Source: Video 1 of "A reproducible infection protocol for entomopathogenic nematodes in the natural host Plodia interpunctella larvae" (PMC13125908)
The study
The authors expose third-instar larvae of the Indian meal moth, one per 35 mm Petri dish, to infective juveniles of an insect-parasitic nematode, either Steinernema carpocapsae or S. hermaphroditum, and follow larval survival. Controls receive sterile water only.

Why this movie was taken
It illustrates the infection step. About 500 surface-sterilised infective juveniles in 50 µl of sterile water are pipetted directly onto each larva. The paper cites Videos 1 and 2 together for Steinernema species with the moth larvae and does not say which nematode species is in which video. It is a single colour view, apparently through a microscope eyepiece, with no fluorescent marker described, so colours are not reporters. A fainter duplicate of the larva's outline beside it is not explained. Time after exposure, frame interval, playback speed and scale are not given; no clock or scale bar is visible in the two frames checked.

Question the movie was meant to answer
What do the nematodes do on and around the larva, do any enter it, and does the larva move or respond?

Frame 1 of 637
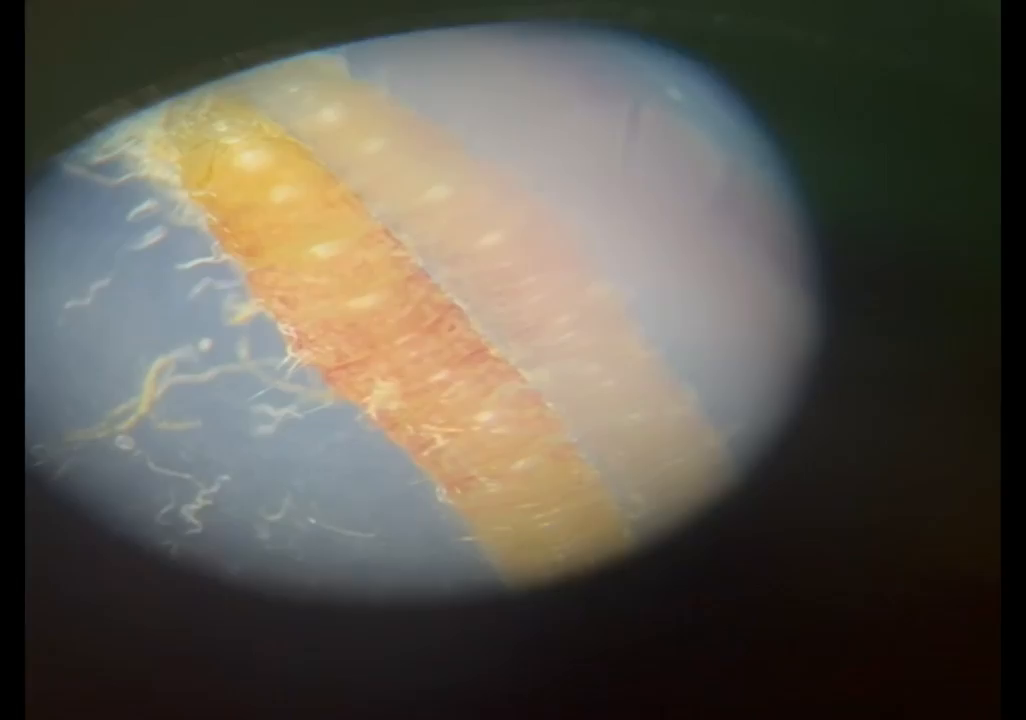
This is a parasite meeting its host: *Steinernema* infective juveniles, applied in a water drop, surround a *Plodia* caterpillar. These juveniles are an arrested, non-feeding third stage that lives on stored reserves and carries symbiotic *Xenorhabdus* bacteria in the gut. In other studies they sense host cues such as carbon dioxide, enter mainly through the mouth, anus or spiracles, then resume development and release the bacteria into the haemocoel, where toxins and immune suppression usually kill the insect within days. The caterpillar's defences are its cuticle, movement and grooming, then blood cells and melanisation if a worm gets inside. The movie probes the first steps: contact, searching, possible entry and the larva's response.

At this moment many juveniles are already at the host. Slender, wavy worms line one flank and lie in the adjacent water, their bends fitting undulatory crawling or swimming, though one frame cannot show motion. Fine pale threads on the cuticle are probably a mix of worms and the larva's own setae. Thicker, branching strands beside the body could be clumped worms, silk or debris. The visible trunk is extended and intact, with no obvious darkened wound. No juvenile is seen entering, and whether the larva is alive or responding cannot yet be judged.

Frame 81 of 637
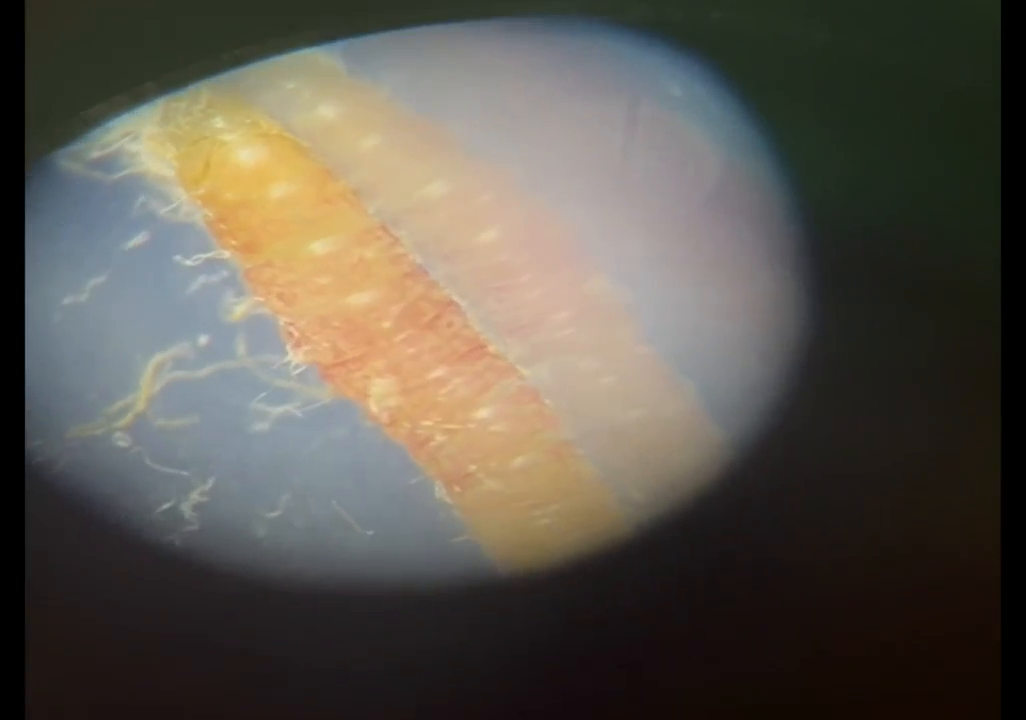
The infective juveniles are alive, and one swings its body while the host stays still. A long juvenile in the water turns as a nearly straight rod about one end, from almost level to a steep slant, roughly 30° over these frames, and a small hook forms at the end that stays put. That is not a travelling wave of undulation, in which bends pass along the body; it fits a slow, one-sided contraction of the body-wall muscles near the anchored end, although passive turning is possible. Wavy neighbours change their bends while staying roughly in place, so flexing yields little progress.

Pale threads on the cuticle also rearrange: a small tangle on the flank opens into separate, straighter lines. Some of these are therefore probably worms rather than setae, which would stay fixed. The thick branching strand keeps its shape, making silk, debris or an inactive clump more likely than a mass of active worms.

The larva shows no clear contraction, curling or grooming; its slight displacement matches a drift of the whole view. It may be resting, weakened or dead. No juvenile visibly enters, and the mouth and anus cannot be identified here.

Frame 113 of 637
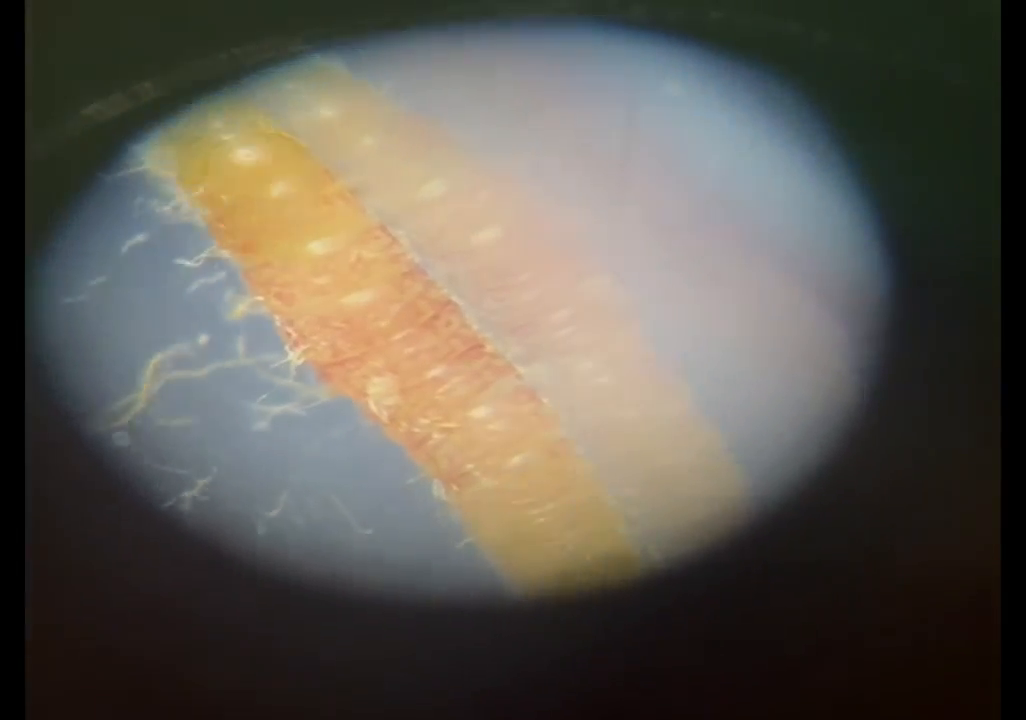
The juveniles keep flexing without getting anywhere. Those in the open water change posture but hold their places: the wavy cluster farthest from the host opens from a tight zigzag into a looser, branched tangle, while the slanted juvenile nearby keeps its hooked end in place and turns only slightly further upright. No net approach to the larva is visible. Their muscles are evidently working, but probably with little to push against in water; searching for host cues could also involve bending in place, and these frames cannot separate the two.

Several pale threads along the flank barely change, so they may be setae or quiet juveniles. Worms at one end of the trunk pass out of the eyepiece view, which is not evidence that they left or entered.

The larva's outline and folds stay constant, with no flinch or curling, and head and tail cannot yet be told apart. No entry is seen.

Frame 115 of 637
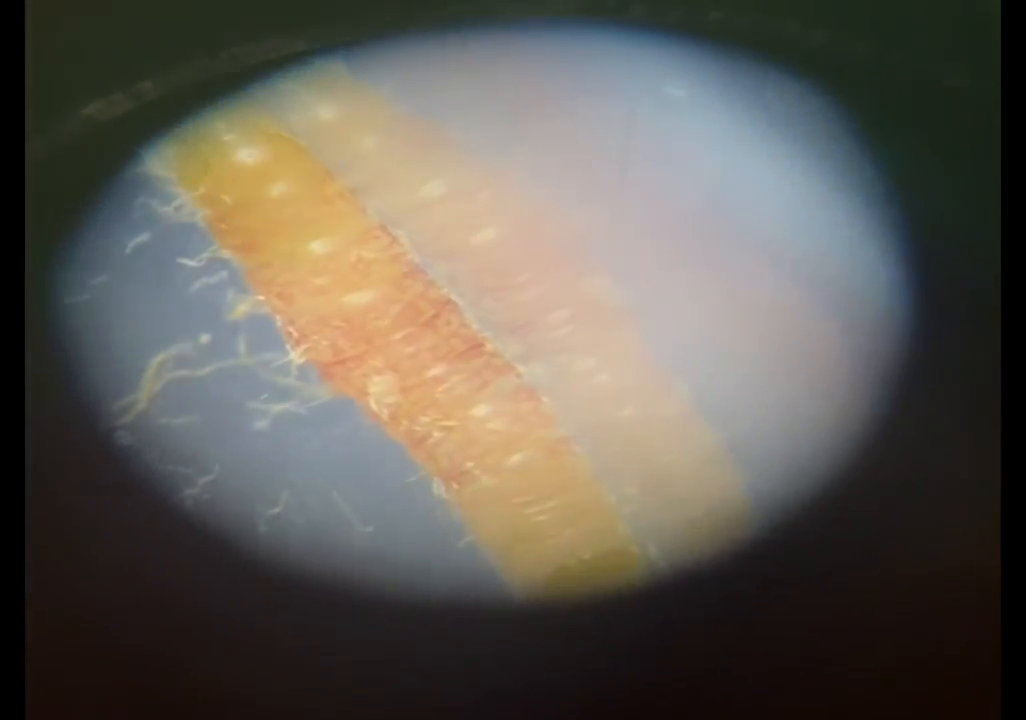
The parasite–host encounter does not visibly advance over these two frames. The slanted juvenile keeps its slight curve, the loose cluster farthest from the host shows at most a slight change in its bends, and the worms along the flank keep their arrangement. The juveniles' posture changes seen earlier therefore build up over more frames than this, although the unknown frame interval prevents estimating a bending rate. So short a pause cannot distinguish resting worms from slowly flexing ones.

The larva's folds and flank outline also stay in register with the neighbouring worms, so there is no sign of a twitch or a peristaltic wave of the body wall. The eyepiece's visible area shifts slightly, so worms lost or gained at its edge have not necessarily moved. No juvenile is seen entering the host.

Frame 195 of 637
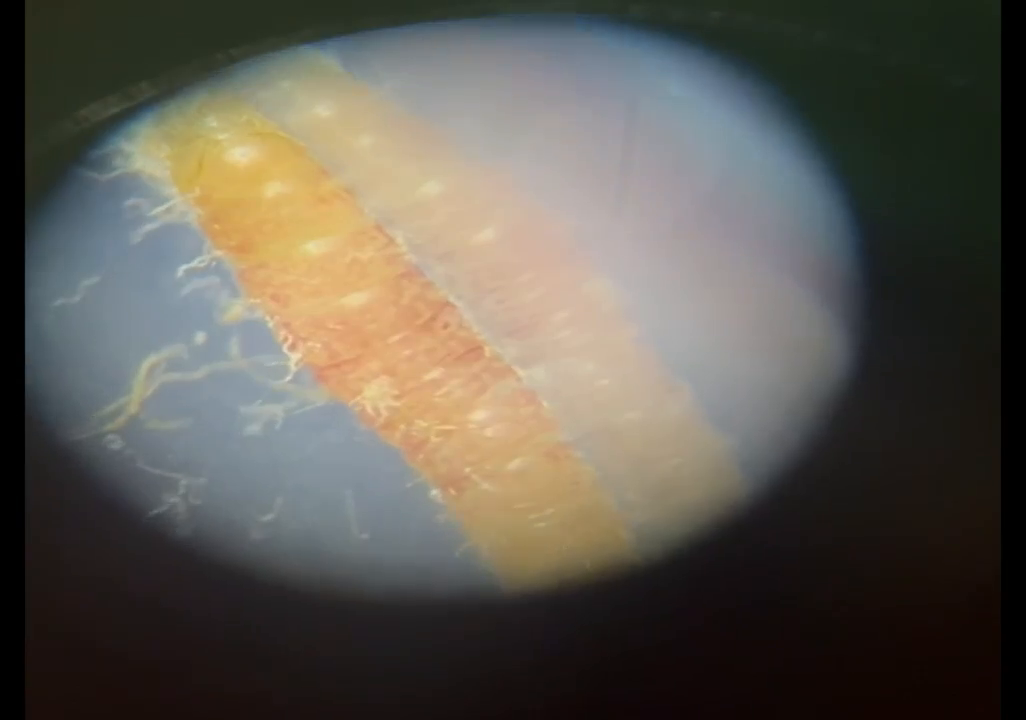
The juveniles on the host keep working at its surface, while the larva gives no visible response. On the mid-trunk cuticle, thin threads spread out from beneath a compact pale clump, turning it into a tuft, and a knot on the nearby flank now shows curled strands looping into the water. The clump's core stays where it was, but setae would not rearrange as its threads do, so these are probably juveniles bending against the cuticle and each other. Such contact could be searching for an opening, but the tuft alone does not mark a spiracle or a penetration site.

In the water, the slanted juvenile swings a further 25° or so toward upright about its hooked end, and the outermost cluster spreads its bends, both still near their earlier places, so posture changes continue with little net travel. The thick branching strand again holds its form, favouring inert material.

The larva's folds keep their spacing, with no contraction, curling or grooming, leaving rest, weakness and death all possible. No juvenile visibly enters.

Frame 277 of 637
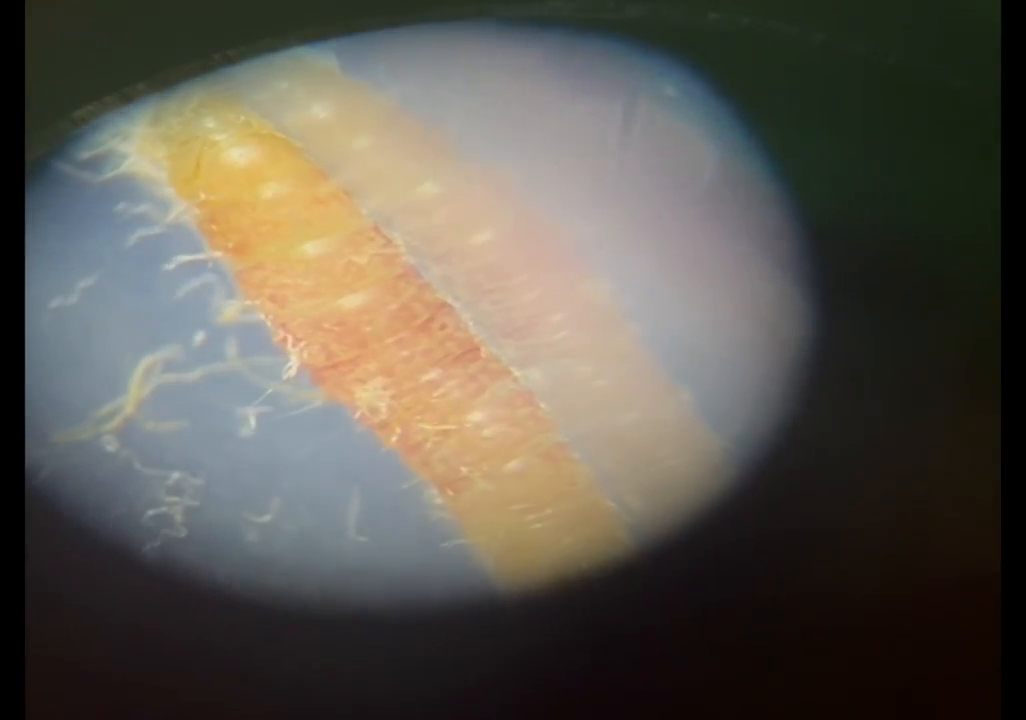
The juveniles keep reshaping themselves against the host and in the water, still with little net travel. The outermost cluster draws its spread bends into a tighter tangle with a looped end early in this interval, then largely holds that form. The long slanted juvenile turns its last 15° or so, reaches upright near the end and stops there, its hooked end never leaving its place. This completes a slow, one-way swing that began when the movie did, so the worm was holding and changing a posture, not swimming.

At the host, the mid-trunk tuft keeps its radiating threads but changes their lengths and directions, one splitting into a fork at the flank edge. This fits juveniles shifting posture on the cuticle and gives no sign that any went inside. Along the flank, one worm extends into a straighter line pointing into the water. Just off the mid-flank, a pale clump shrinks to a hooked outline, and a thin strand between it and the knot, present at the start of the movie and faint at the last note, shows clearly again.

The larva's folds and outline hold steady, with no contraction or grooming, so its condition remains unresolved. No entry is visible.

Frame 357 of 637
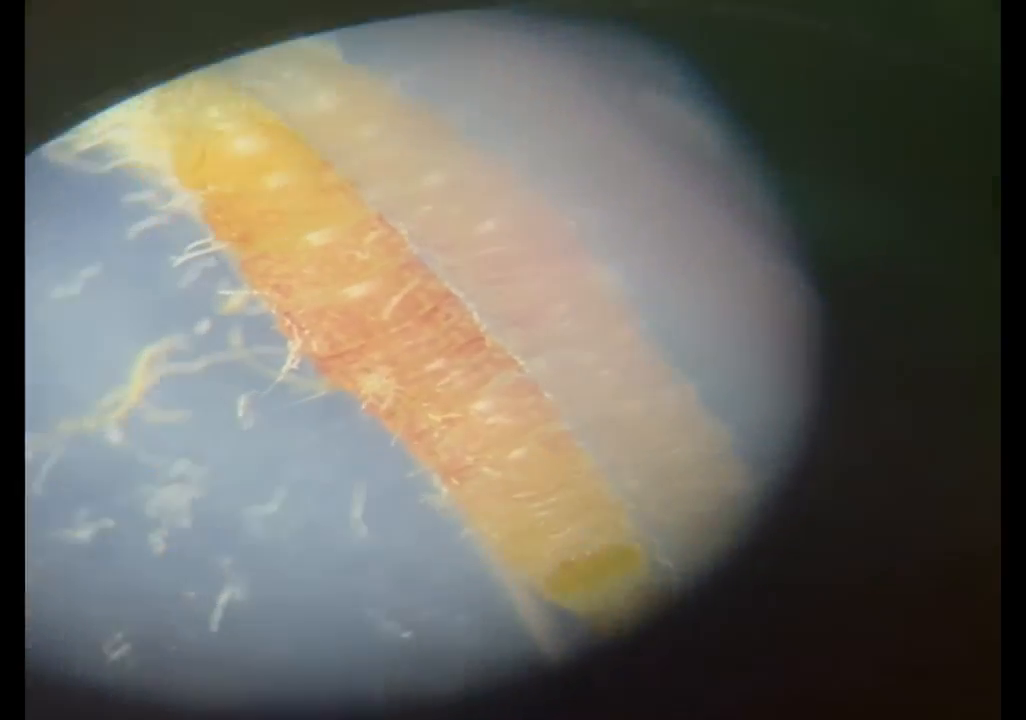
The juveniles keep bending at the host and in the water, while the larva stays passive. Below the mid-trunk tuft, a juvenile that was curled on the cuticle reaches out over the flank edge as a longer strand early in the interval, then shows as a short bright rod standing into the water before it fades near the end. This fits a worm holding the cuticle at one end and lifting the other, a searching-like posture; its fading could be withdrawal or focus and is not evidence of entry. The knot on the mid-flank extends a strand toward the nearby pale clump, and the clump narrows to a loop, which fits worms stretching while they stay near the cuticle. A separate fine straight thread keeps its line, so it is more likely silk or a seta.

The mid-trunk tuft keeps radiating threads around its fixed core. Late blur prevents reading the outermost cluster's final posture.

A shift of the view reveals more juveniles in the water and one end of the larva, with a darker plate across its back. This is probably sclerotised cuticle, either the shield behind the head or the anal plate, rather than a melanised wound. No worms are clearly gathered there and none visibly enters. The trunk shows no contraction or curling.

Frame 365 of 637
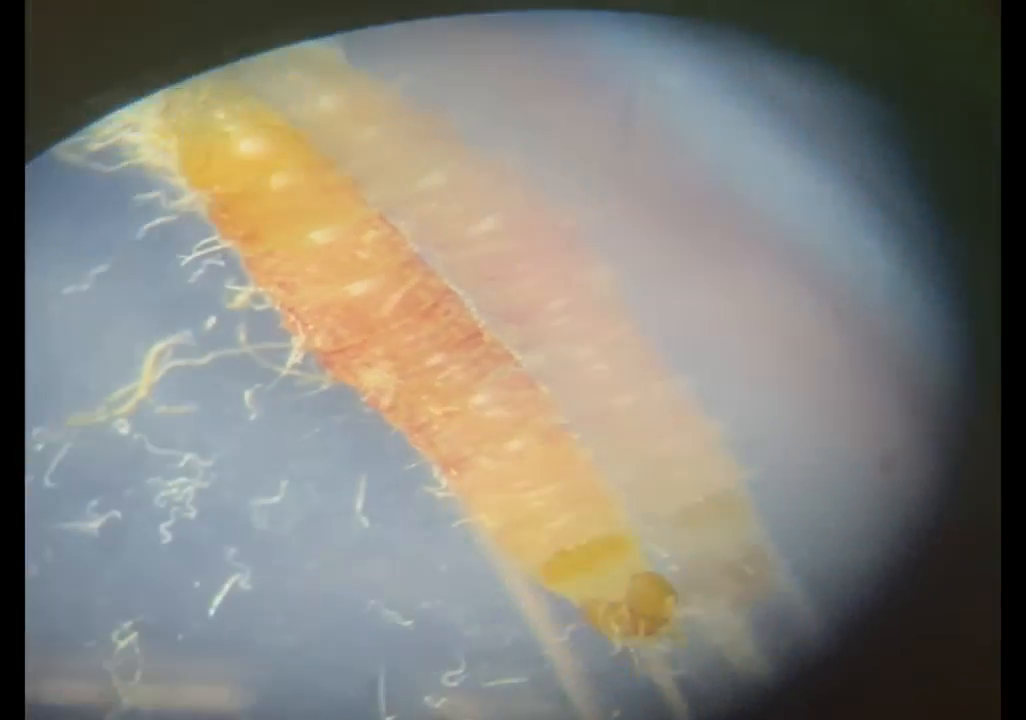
The larva's head is now in view, so the juveniles' position can be judged against a likely entry route. A rounded, brown, hard-looking structure lies just beyond the darker plate. This is probably the sclerotised head capsule, which would make the plate the prothoracic shield, where the cuticle is hardened behind the head, rather than the anal plate. The mouth should lie at the far tip of this end, where short pale projections stick out. They could be mouthparts, setae or juveniles, and none is seen moving inward.

The head appears because the visible area widens, not because the larva extends it: plate and trunk folds keep their arrangement, and the head holds its posture once visible. Host behaviour therefore gives no new evidence of life or defence.

Clearer focus shows more coiled and straight juveniles in the water near the head, so worms surround this end too, but no inward travel toward the mouth is visible. The outermost cluster remains tightly wavy, with no clear change beyond the sharper view.

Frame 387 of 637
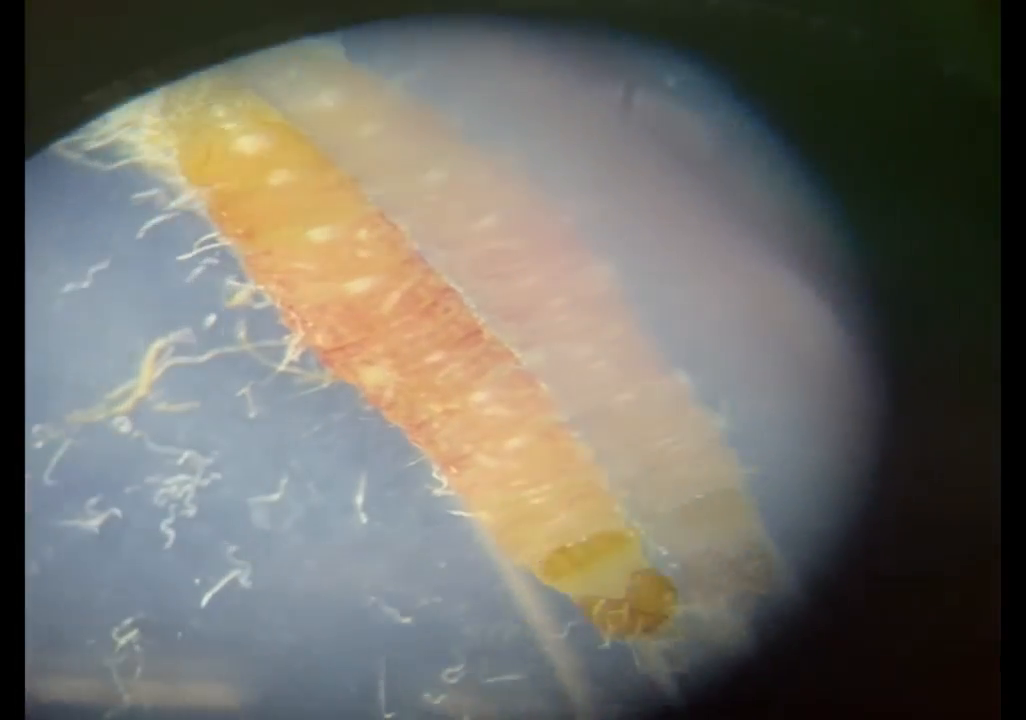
The juveniles make only small posture changes over this short interval, and the larva still gives no response. Near the mid-flank, a small worm in the water opens from a compact loop into a thinner, forked outline, and the slanted juvenile bends slightly more at one end. Closer to the head, a worm against the flank looks more curled. The outermost cluster and the coiled worms beside the head nearly hold their shapes, which supports uneven activity, with some worms flexing while their neighbours rest. None travels clearly toward the mouth.

The larva's head and trunk folds stay in place. A pale band between the head and the darker shield shows more distinctly, probably the flexible neck membrane. Because the head does not advance, clearer viewing explains this better than neck extension. There is no visible biting, head swinging or recoil, although worms lie close by; rest, weakness and death remain possible, and no entry is seen.

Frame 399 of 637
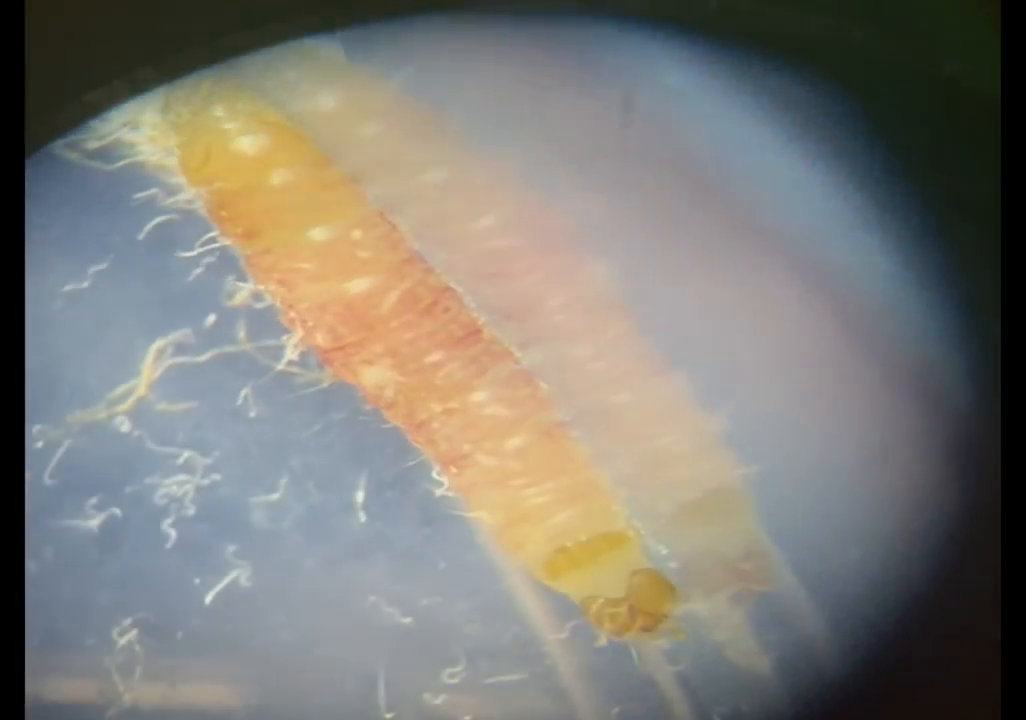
The encounter pauses again: the juveniles largely hold their postures, and the larva does not respond. The outermost cluster stays tightly wavy, the forked worm off the mid-flank keeps its outline, and the coiled juveniles beside the head remain coiled. None advances toward the mouth. Because the same worms flexed in longer intervals, this fits quiet spells between bouts of bending, or movement too slow to show here, rather than death.

The head now resolves into two rounded lobes with a groove between them, which supports its identification as a caterpillar's paired-lobed, sclerotised head capsule. The head, pale neck band and shield keep their positions, so the sharper outline comes from clearer, brighter viewing rather than a head turn. A pale streak beyond the mouth end could be silk, but it resembles the streak along the flank and may be a reflection, so it is not evidence of spinning. No entry is seen.

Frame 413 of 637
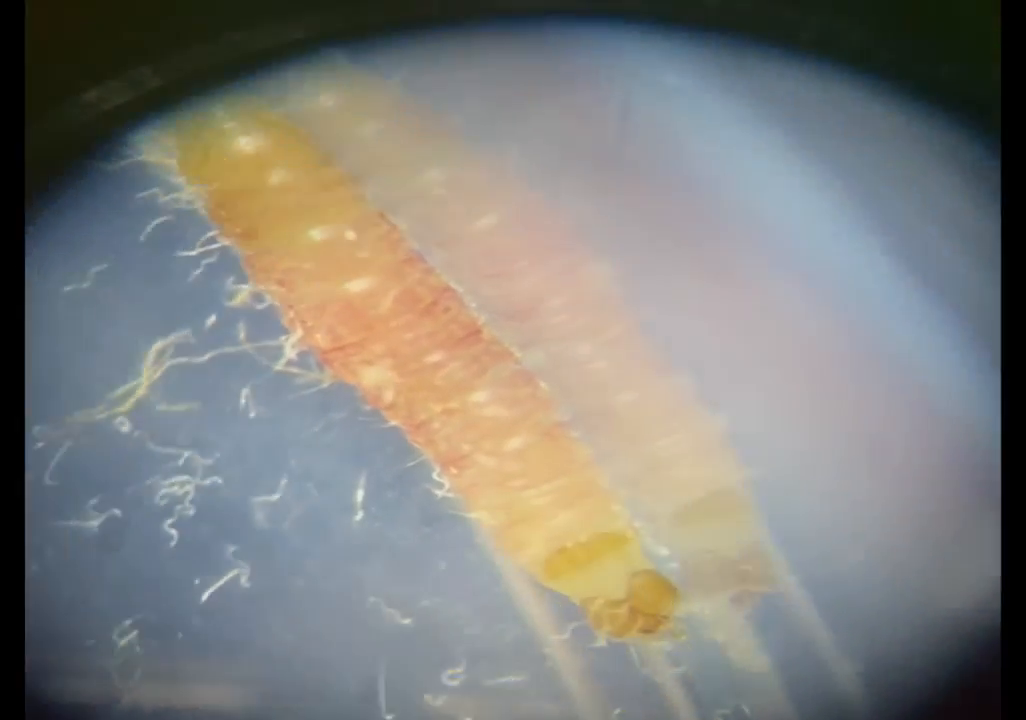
The juveniles hold nearly the same postures over this short interval, and the caterpillar does not respond. The slanted juvenile keeps its hooked end and the worms near the head their coils. This looks like a lull, but it is slow movement more than rest: compared with the frame in which the head first appeared, an arm of the outermost cluster has lengthened, its looped end has straightened, and a worm off the flank toward the end opposite the head has arched from a nearly straight line. The change in any dozen frames is small, yet it adds up, so these worms are still bending.

The tangle at the end of the trunk opposite the head looks thinner only because the eyepiece edge now cuts across it, so those worms cannot be counted as having left or entered the larva. The head lobes, neck band, shield and trunk folds keep their spacing, with no head turn, biting or body-wall wave. No juvenile advances to the mouth, and no entry is seen.

